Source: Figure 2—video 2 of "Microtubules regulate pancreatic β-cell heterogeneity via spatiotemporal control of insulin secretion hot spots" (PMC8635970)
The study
The authors attach intact mouse pancreatic islets to dishes coated with vascular extracellular matrix, alter microtubules with drugs, and record single insulin secretion events from β-cells by TIRF microscopy at the attached side of the islet.

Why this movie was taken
It is the microtubule-depolymerised condition (nocodazole, 5 µM, at least 4 h beforehand), one of a set with DMSO and taxol movies. Left panel: low glucose (2.8 mM). Right panel: high glucose (20 mM). Greyscale is FluoZin-3, a cell-impermeant dye that fluoresces on binding zinc, which is co-released with insulin; a brief flash represents one secretion event. Background dye signal can build up. For analysis each image was subtracted from the previous one; whether the movie shows such subtracted images is not stated. Cell outlines are not drawn. Caption: five-frame projections through time, 325 ms per slice, about 8.5 min; printed clock 00:00 to 08:39 (min:s). In the assay, recording started within 2 min of adding dye and glucose. Scale bars 10 µm.

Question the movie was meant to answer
Where and when do secretion events occur in nocodazole-treated islets in each glucose condition?

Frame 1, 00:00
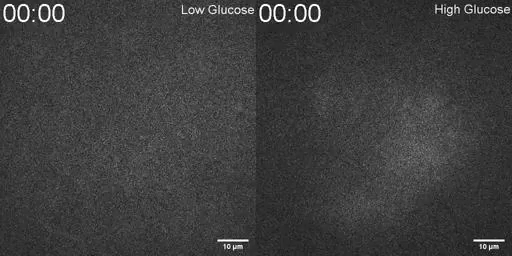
Β-cells at the attached face of each islet rest on vascular matrix, which stands in for the capillary side toward which they normally secrete. They store insulin in dense-core granules, crystallised with zinc. In work on β-cells generally, glucose metabolism raises ATP and closes K-ATP channels; the membrane depolarises, calcium enters, and SNARE-docked granules fuse. Each fusion frees zinc with the insulin, and extracellular FluoZin-3 should report it as a brief local flash. Microtubules carry granules through the cell, but in β-cells their dense, non-radial network is also thought to draw granules away from the membrane. With nocodazole having removed most of that network hours earlier, the movie tests whether fusion is still gated by glucose, and whether it is spread among cells and membrane sites or concentrated.

At the first time point I can resolve no discrete secretion event in either islet. FluoZin-3 is nearly even at 2.8 mM glucose, whereas at 20 mM it forms a broad, faint patch several tens of micrometres across, with dimmer surroundings. That is too diffuse for a single granule's release. It could be zinc already released and pooled in the narrow space under the cells, since recording began up to 2 min after glucose, but uneven attachment, dye access or illumination could explain it equally well.

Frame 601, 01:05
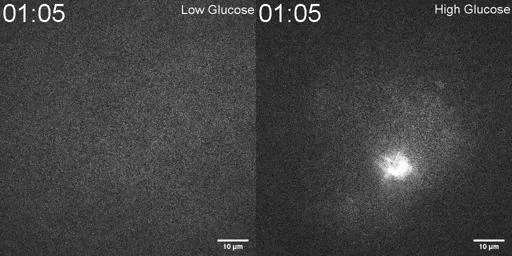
Β-cells in the islet at 20 mM glucose have begun to release zinc, and presumably insulin with it, at their matrix-facing membrane. After about 45 s without a clear flash, FluoZin-3 lights up at two sites about 23 µm apart at 00:45, then at single sites at 00:48, 00:54 and 01:00. At 01:05 a far larger flare appears about 5 µm from the 00:54 site and is absent from the views about a second before and after. Most early flashes are 2 to 4 µm wide, but this one spans roughly 9 µm, about one β-cell's footprint, although a granule is only about 0.3 µm across. Zinc probably spread through the thin cleft beneath the cell. One fusion could do this, but several granules fusing almost together would look the same.

The delay fits the known chain from glucose metabolism to calcium entry, though the exact time since glucose is unknown. The diffuse patch brightens by about a quarter over this minute while its surroundings stay level, as expected if zinc is pooling under these cells; dye still arriving there would look similar. At 2.8 mM I find no flash so far, consistent with fusion needing glucose.

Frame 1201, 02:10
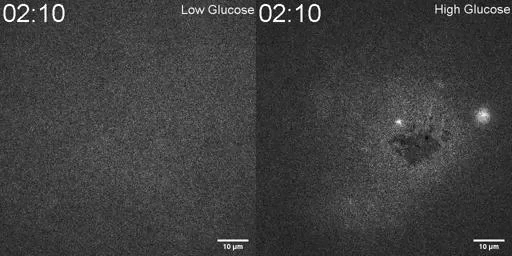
Several β-cells at 20 mM glucose are now secreting almost continuously, each fusion apparently on its own schedule. I resolve about fifty FluoZin-3 flashes in this minute, and hardly any outlasts a second, so the zinc disperses quickly. They include flashes at 01:07 and 01:12, one more than 30 µm from the patch centre at 01:19, an adjacent pair at 01:26, a rounder flare beyond the patch at 01:48, two close to one border at 02:09 and three separate sites at 02:10. Most lie within about 20 µm of the patch centre, so the active cells are still mainly central.

The islet at 2.8 mM also releases: a flare about 8 µm wide flashes at 01:11 and a fainter one at 01:44, each gone within about a second. Without microtubules some fusion therefore occurs at low glucose, far less often than at high glucose. Untreated β-cells also have some basal release, so this need not be a nocodazole effect.

A dark area opens inside the glow from about 01:30 and reaches 10 to 15 µm. It forms where the glow had been brightest, and its grain fades with it, so the accumulated dye signal has probably reached the detector's limit in frame-to-frame differences. Cells pressing closer to the matrix are a weaker alternative.

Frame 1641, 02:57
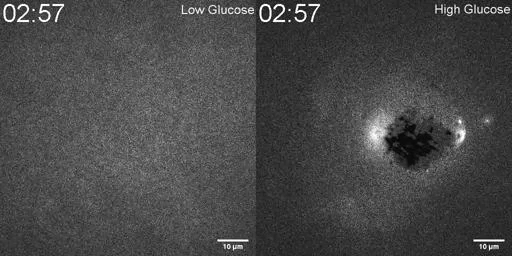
The 20 mM islet keeps secreting briskly, with about forty resolved flashes in 47 s, and release recurs around one group of cells. FluoZin-3 flares across about 9 µm at 02:20 and 7 µm at 02:47, and at 02:57 another broad flare appears with a crescent on the opposite side of the dark area. One border lights up at 02:17, 02:19, 02:31, 02:42, 02:48 and 02:57 within several micrometres, suggesting repeated release by the same or adjoining cells, though without outlines I cannot assign it. Other flashes lie farther out, about 20 to 26 µm from the patch centre at 02:33 and 02:34.

The dark area widens to about 25 µm and its core loses nearly all grain, as growing dye saturation would produce. It hides any secretion beneath it, so the ring of events partly reflects where release can still be seen, and the crescent may be the visible rim of a flare that is otherwise hidden. A round dark spot a few micrometres wide at 02:31, gone within a second, is probably the shadow of zinc clearing after an unsampled release.

The 2.8 mM islet releases too: flashes 4 to 6 µm wide at 02:31 and 02:47, each confined to one view. Without microtubules, fusion is sparse at low glucose and frequent at high.

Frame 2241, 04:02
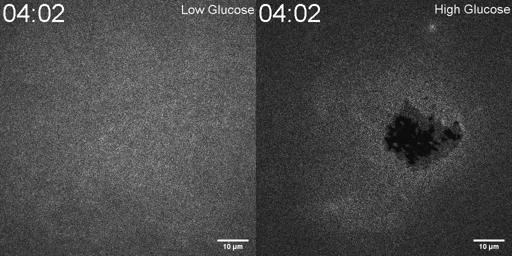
Secretion at 20 mM glucose continues without a lull and is spreading outward: I resolve about sixty FluoZin-3 flashes in this 65 s. Many now lie more than 30 µm from the centre of the islet's glow, where only a few had occurred before, so more peripheral β-cells have probably been recruited. The dark area hides central release, but that cannot explain why outlying sites were quiet earlier. Several flares are large: about 7 µm at 03:34, a 12 µm burst at 03:45, 8 µm at 03:50 and 7 µm at 03:54. The border used before 02:57 flashes again at 03:01, 03:15, 03:25 and 03:47. A compact flash at 04:02 lies about 25 µm beyond the dark area, probably in another cell.

The nocodazole-treated islet at 2.8 mM also releases more often than before, with flashes at 03:21, 03:29, 03:31, 03:44 and 03:54 at separate sites. The 03:44 flash is bright and about 5 µm wide; dim signal about 1 µm away at 03:45 may be its zinc dispersing or a second fusion. Basal release is therefore real but sparse; this movie alone cannot attribute it to microtubule loss.

The dark area stays about 25 µm wide while its core goes flat, which fits saturation.

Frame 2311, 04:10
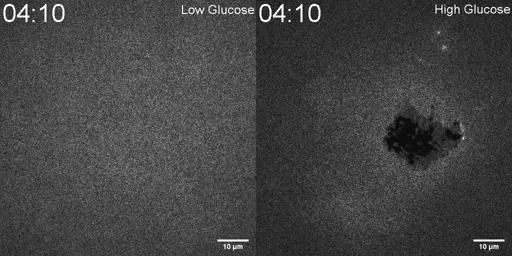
The islet at 20 mM glucose is secreting almost every second, from sites up to about 70 µm apart, so several β-cells must be contributing. FluoZin-3 flashes at two sites at 04:04, one large and well beyond the dark area, then at 04:05, 04:06, 04:07 (broad flares, two of them about 7 and 6 µm wide), 04:08, 04:09 and 04:10. Each vanishes within about a second. The 04:04 and 04:05 flashes on one side lie about 3 µm apart, and the paired 04:10 spots are within about 3 to 8 µm of the 04:02 site, suggesting local reuse amid widespread release.

At 2.8 mM a flash about 3 to 4 µm wide appears at 04:06 and is gone in the next view. It falls within about 1 µm of the 03:31 site, so a basal release site seems to have been reused there too, though two granules in adjoining cells remain possible.

The dark area has a flat, almost noise-free core amid raised background, as expected of detector saturation in subtracted images. Accumulated dye signal therefore probably still hides secretion there.

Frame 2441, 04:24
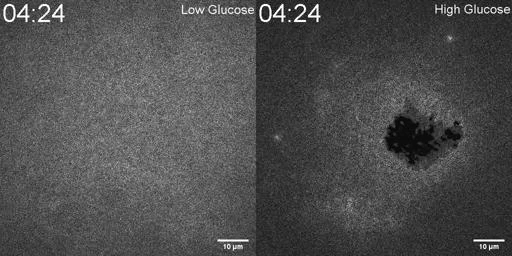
The nocodazole-treated islet at 20 mM glucose keeps up frequent release from several β-cells, with some membrane regions used repeatedly. FluoZin-3 flares beside the dark area at 04:13 and within a second is replaced by flashes at two other sites, fitting brief pulses of zinc that disperse quickly. At 04:20 five sites flash in two successive views under a second apart, one of them a broad flare against the dark area. A compact flash follows at 04:21, a bright one against the opposite border at 04:22, and two about 66 µm apart at 04:24. Such near-coincident release across the islet fits many cells sharing a raised calcium level, which this movie does not report, or simply a high rate of independent fusions.

Both 04:24 sites have nearby precedents: one lies about 4 µm from the 04:10 pair, the other about 4 µm from a weak 04:14 flash. The same cells probably released again, by fusing different granules at nearby membrane, though without outlines adjoining cells remain possible.

The dark area keeps its jagged outline as its core fluctuates. At 2.8 mM I find no flash, so basal release remains sparse.

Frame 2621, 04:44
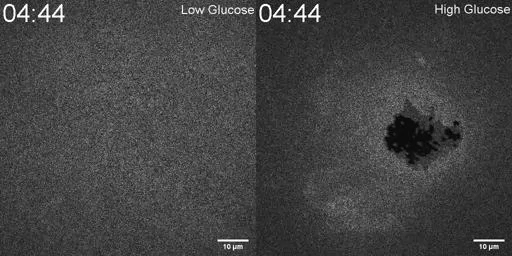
Β-cells at 20 mM glucose keep releasing insulin asynchronously, probably because granules fuse independently in several cells rather than in one islet-wide burst. FluoZin-3 flares beside the dark area at 04:27, then at single sites at 04:28 and 04:29. At 04:30 two compact flashes stand about 30 µm apart, and these have vanished by 04:33. Bright flashes at 04:39 and 04:42 lie about 3 µm apart, and one at 04:40 falls about 3 µm from one of the 04:24 sites, strengthening the case for local reuse. A larger flash at 04:43 lies well outside the dark area.

A different behaviour shows near those reused sites: a faint spot keeps almost the same position at 04:27, 04:37 and 04:44 and was already there before this interval. It follows bright flashes at that place at 03:15 and 03:32, so zinc lingering in a crevice, or small repeated fusions at a favoured patch, could sustain it. The diffuse glow toward the far edge also persists, more like pooled zinc than single events.

The dark core barely changes shape and still conceals any release there. At 2.8 mM one diffuse flash about 7 µm wide appears at 04:39 and is gone in the next view, so basal release continues, much more rarely than at high glucose.

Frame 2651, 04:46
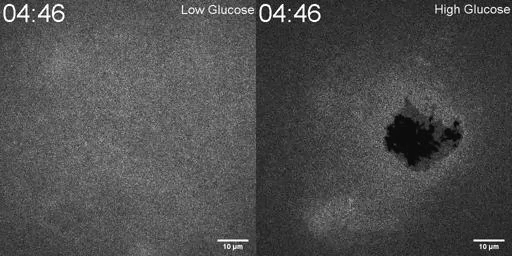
Three separate membrane sites at 20 mM glucose, probably in different β-cells, release insulin within about two seconds. FluoZin-3 flashes at 04:45 at two sites about 18 µm apart; by 04:46 both are gone and another, roughly 4 to 5 µm wide, stands near the opposite edge of the dark area, about 50 µm from the nearer one. This scatter fits independently timed fusions.

A broad glow then strengthens about 10 µm from one of the 04:45 sites. It has no compact core, so it may be zinc arriving from release above the TIRF layer or spreading under the cells. The faint long-lived spot seen at 04:44 stays put while these flashes come and go, which favours lingering zinc over single brief fusions.

At 2.8 mM a small flash appears at the edge of the field at 04:46 and fades over the next views, probably another basal release, though cut off by the edge. The haze that brightens most of the field at the same moment is not a response: the whole field has wavered by a similar amount throughout, so illumination or noise explains it better than zinc from deeper cells.

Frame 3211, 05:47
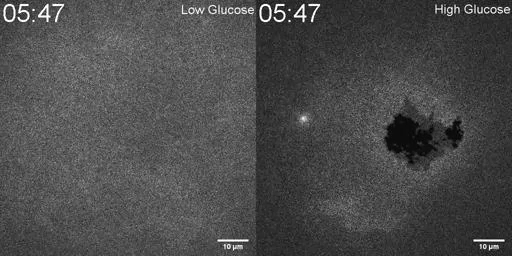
Β-cells at 20 mM glucose release insulin steadily, and most visible release now comes from the islet's outer cells. I resolve about forty FluoZin-3 flashes in this minute, half of them more than 35 µm from the centre of the glow and some nearly 90 µm apart. Several sites flash together at 04:51; large flares follow at 05:00, 05:02 (about 9 µm), 05:03, 05:33 and 05:44, with compact flashes at 05:07 and 05:47 about 20 µm apart. Recruitment of peripheral cells would give this pattern. Central release hidden by the dark area adds to it.

A dark spot about 6 µm wide beside the dark area at 04:57 lasts under a second. It is probably a subtraction shadow of zinc clearing after an unsampled release, since neighbouring membrane flashed at 04:52 and 05:00. Cell sealing should not reverse so fast, so this supports subtracted images and saturation in the lasting dark area.

At 2.8 mM, FluoZin-3 flashes at three sites: 4 to 6 µm wide at 04:59 and 05:11, and a small one at 05:44, each in a single view. Basal fusion thus persists at a few events per minute at most. The haze that comes and goes across the whole field has no focus, so I would not count it.

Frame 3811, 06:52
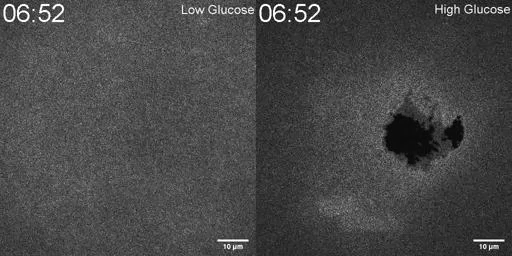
The β-cells at 20 mM glucose still release insulin, at membrane sites up to about 90 µm apart, but the pace is falling. I resolve about 27 FluoZin-3 flashes in this 65 s, against about 60 in the equally long stretch from 02:57 to 04:02, and the fall also holds well away from the dark area. Release may be slowing as release-ready granules run down, or calcium entry may have eased; the movie reports neither. 

Large flares stand at opposite sides of the islet: about 6 µm wide at 06:01, 5 µm at 06:26 and several micrometres at 06:42, each gone in the next view. At 06:10 three flashes form a row, about 6 and 10 µm apart, and at 06:17 three more appear near the same outer edge. Such clusters could be several granules released by one cell, or neighbouring cells responding together; without outlines I cannot tell.

A faint dark spot at 05:58, brief like the others, again looks like a shadow of clearing zinc. The dark core fills and thins within a nearly fixed outline, as saturation would predict.

At 2.8 mM one faint flash about 4 µm wide appears at 06:23, so basal release is now rare.

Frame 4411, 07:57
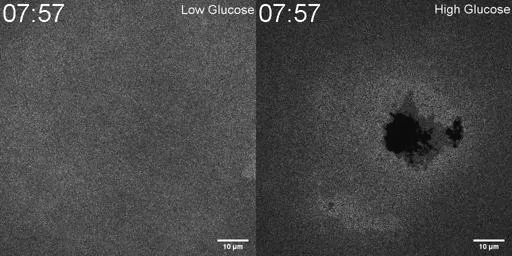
Β-cells at 20 mM glucose are still fusing insulin granules late in the recording, though more slowly, with about 18 resolved flashes in 65 s. FluoZin-3 flashes at three sites in three successive views: a flare about 7 µm wide at 06:58, one about 24 µm away at 06:59 and one beside the dark area at 07:00. Another broad flare follows at 07:09, then a compact flash on the far side of the islet at 07:19 and one about 4 µm wide at 07:25. A flash at 07:52 falls on the 07:00 site, and one at 07:47 lies about 3 µm from it; earlier flashes at 04:31 and 05:44 lay within about 1 µm. Fusion has therefore returned to one small membrane region over more than three minutes, as a favoured release site would.

A dark spot at 07:25, gone in the next view, probably marks zinc clearing after an unsampled release. A smaller one within the far-edge glow lasts from about 07:43 to 07:57, too long for such a shadow. If dye saturation is right, pooled zinc may be reaching that limit there too.

At 2.8 mM a compact flash about 4 µm wide appears at 07:43, a clear basal release. A weak patch at the field's edge brightens slowly over about a minute, so it is more likely pooled zinc or background than a fusion.

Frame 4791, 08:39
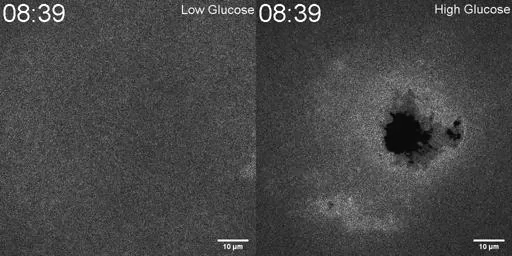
Β-cells in the nocodazole-treated islet at 20 mM glucose release insulin almost to the end of the recording, at widely separated membrane sites and at a reduced pace of about a dozen resolved flashes in 42 s. FluoZin-3 flashes beyond the dark area at 08:06, near the far edge at 08:15 and 08:24, and across about 7 µm beyond the dark area at 08:32, gone by 08:39. At 08:17 an 8 µm flare has two peaks about 3 µm apart, so at least two fusions probably overlapped there. A dark spot at the far edge at 08:11, gone in the next view, probably marks zinc clearing after an unsampled release; it and the 08:32 site lie nearly 70 µm apart, so surely in different cells. The final glow is broad and coreless, so I would not count it as fusion.

At 2.8 mM I find no flash in this interval. The edge patch keeps brightening slowly to 08:39, more like pooled zinc or uneven background than release.

Overall, with microtubules depolymerised, high glucose drives asynchronous release that begins centrally, spreads outward, peaks between about two and five minutes and then slows, with some local reuse. Low glucose gives fewer than twenty flashes in all. Glucose still strongly controls fusion, at least in these two islets.

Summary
Β-cells store insulin with zinc in granules. Glucose metabolism is known to depolarise the membrane and admit calcium, which triggers granule fusion. FluoZin-3 reports the released zinc as a brief flash. Here the microtubules, which both deliver granules and are thought to withdraw them from the membrane, had been depolymerised beforehand.

At 20 mM glucose, the first flashes came at 00:45 and a 9 µm flare at 01:05. Release then ran at about 50 to 60 bright flashes per minute in the sampled views until about 05:00, and fell to 10 to 15 per minute by the end. Since only part of the recording was sampled, true rates are higher. Most flashes lasted under a second. They began within about 15 µm of the centre of the islet's glow; after 03:00 many lay more than 30 µm away. At 2.8 mM, 18 flashes were found from 01:11 to 07:43, most of them dimmer.

A dark area growing from about 01:30 is more likely dye saturation in subtracted images than cell sealing, and it hides any release there.

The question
The movie largely answers this. In the nocodazole-treated islet at high glucose, secretion ran from 00:45 to 08:32, first centrally and then widely scattered, with asynchronous flashes from many cells. At low glucose, sparse single flashes occurred at scattered sites, densest between 03:20 and 04:10. Counting bright flashes by the same rule gives about 290 at high glucose against 7 at low, so release remained strongly glucose-dependent.

By the same rule, the DMSO islet at high glucose gave about 100 flashes, most numerous in its second minute, and the taxol islet fewer than 10. DMSO at low glucose gave about as many as, or more than, nocodazole at low glucose. This fits microtubules restraining glucose-driven release rather than basal release, but each movie shows one islet per condition, with different attachment and brightness. Other work found that nocodazole enhances glucose-stimulated secretion while leaving glucose-induced calcium influx unaffected (reviewed in PMC9305484). Without cell outlines I cannot count responding cells.

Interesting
1. The dark area develops where the glow was brightest. Similar dark patches appear late in the DMSO islet at low glucose, so they need neither nocodazole nor high glucose. I am fairly confident of saturation, but not of its source: pooled zinc, or a damaged cell that admitted FluoZin-3. Raw images at lower gain, a dead-cell dye and an extracellular zinc chelator would help.

2. Release spreads outward over minutes, which the DMSO islet does not show. Peripheral cells may be recruited later, or central cells may run down; hidden central events exaggerate the shift but do not explain early silence at the periphery. My confidence in the pattern is moderate, in any cause low. Simultaneous calcium imaging would test recruitment.

3. Flares range from compact spots to about 12 µm across (03:45); bright ones are typically 3 to 4 µm. Large ones could be several granules fusing together, or zinc spreading in a narrow cleft. My confidence in multigranular release is low. Faster unprojected imaging with a fusion-pore reporter could distinguish them.

4. Sites recur. Away from the dark area, 45% of flashes lie within 1.5 µm of another occurring at least 2 s apart, against about 25 to 30% when positions are scattered by 5 to 8 µm. DMSO shows 57% against about 30%. Favoured release sites thus seem to survive microtubule loss. Membrane outlines and labelling of scaffolds such as ELKS would test this.

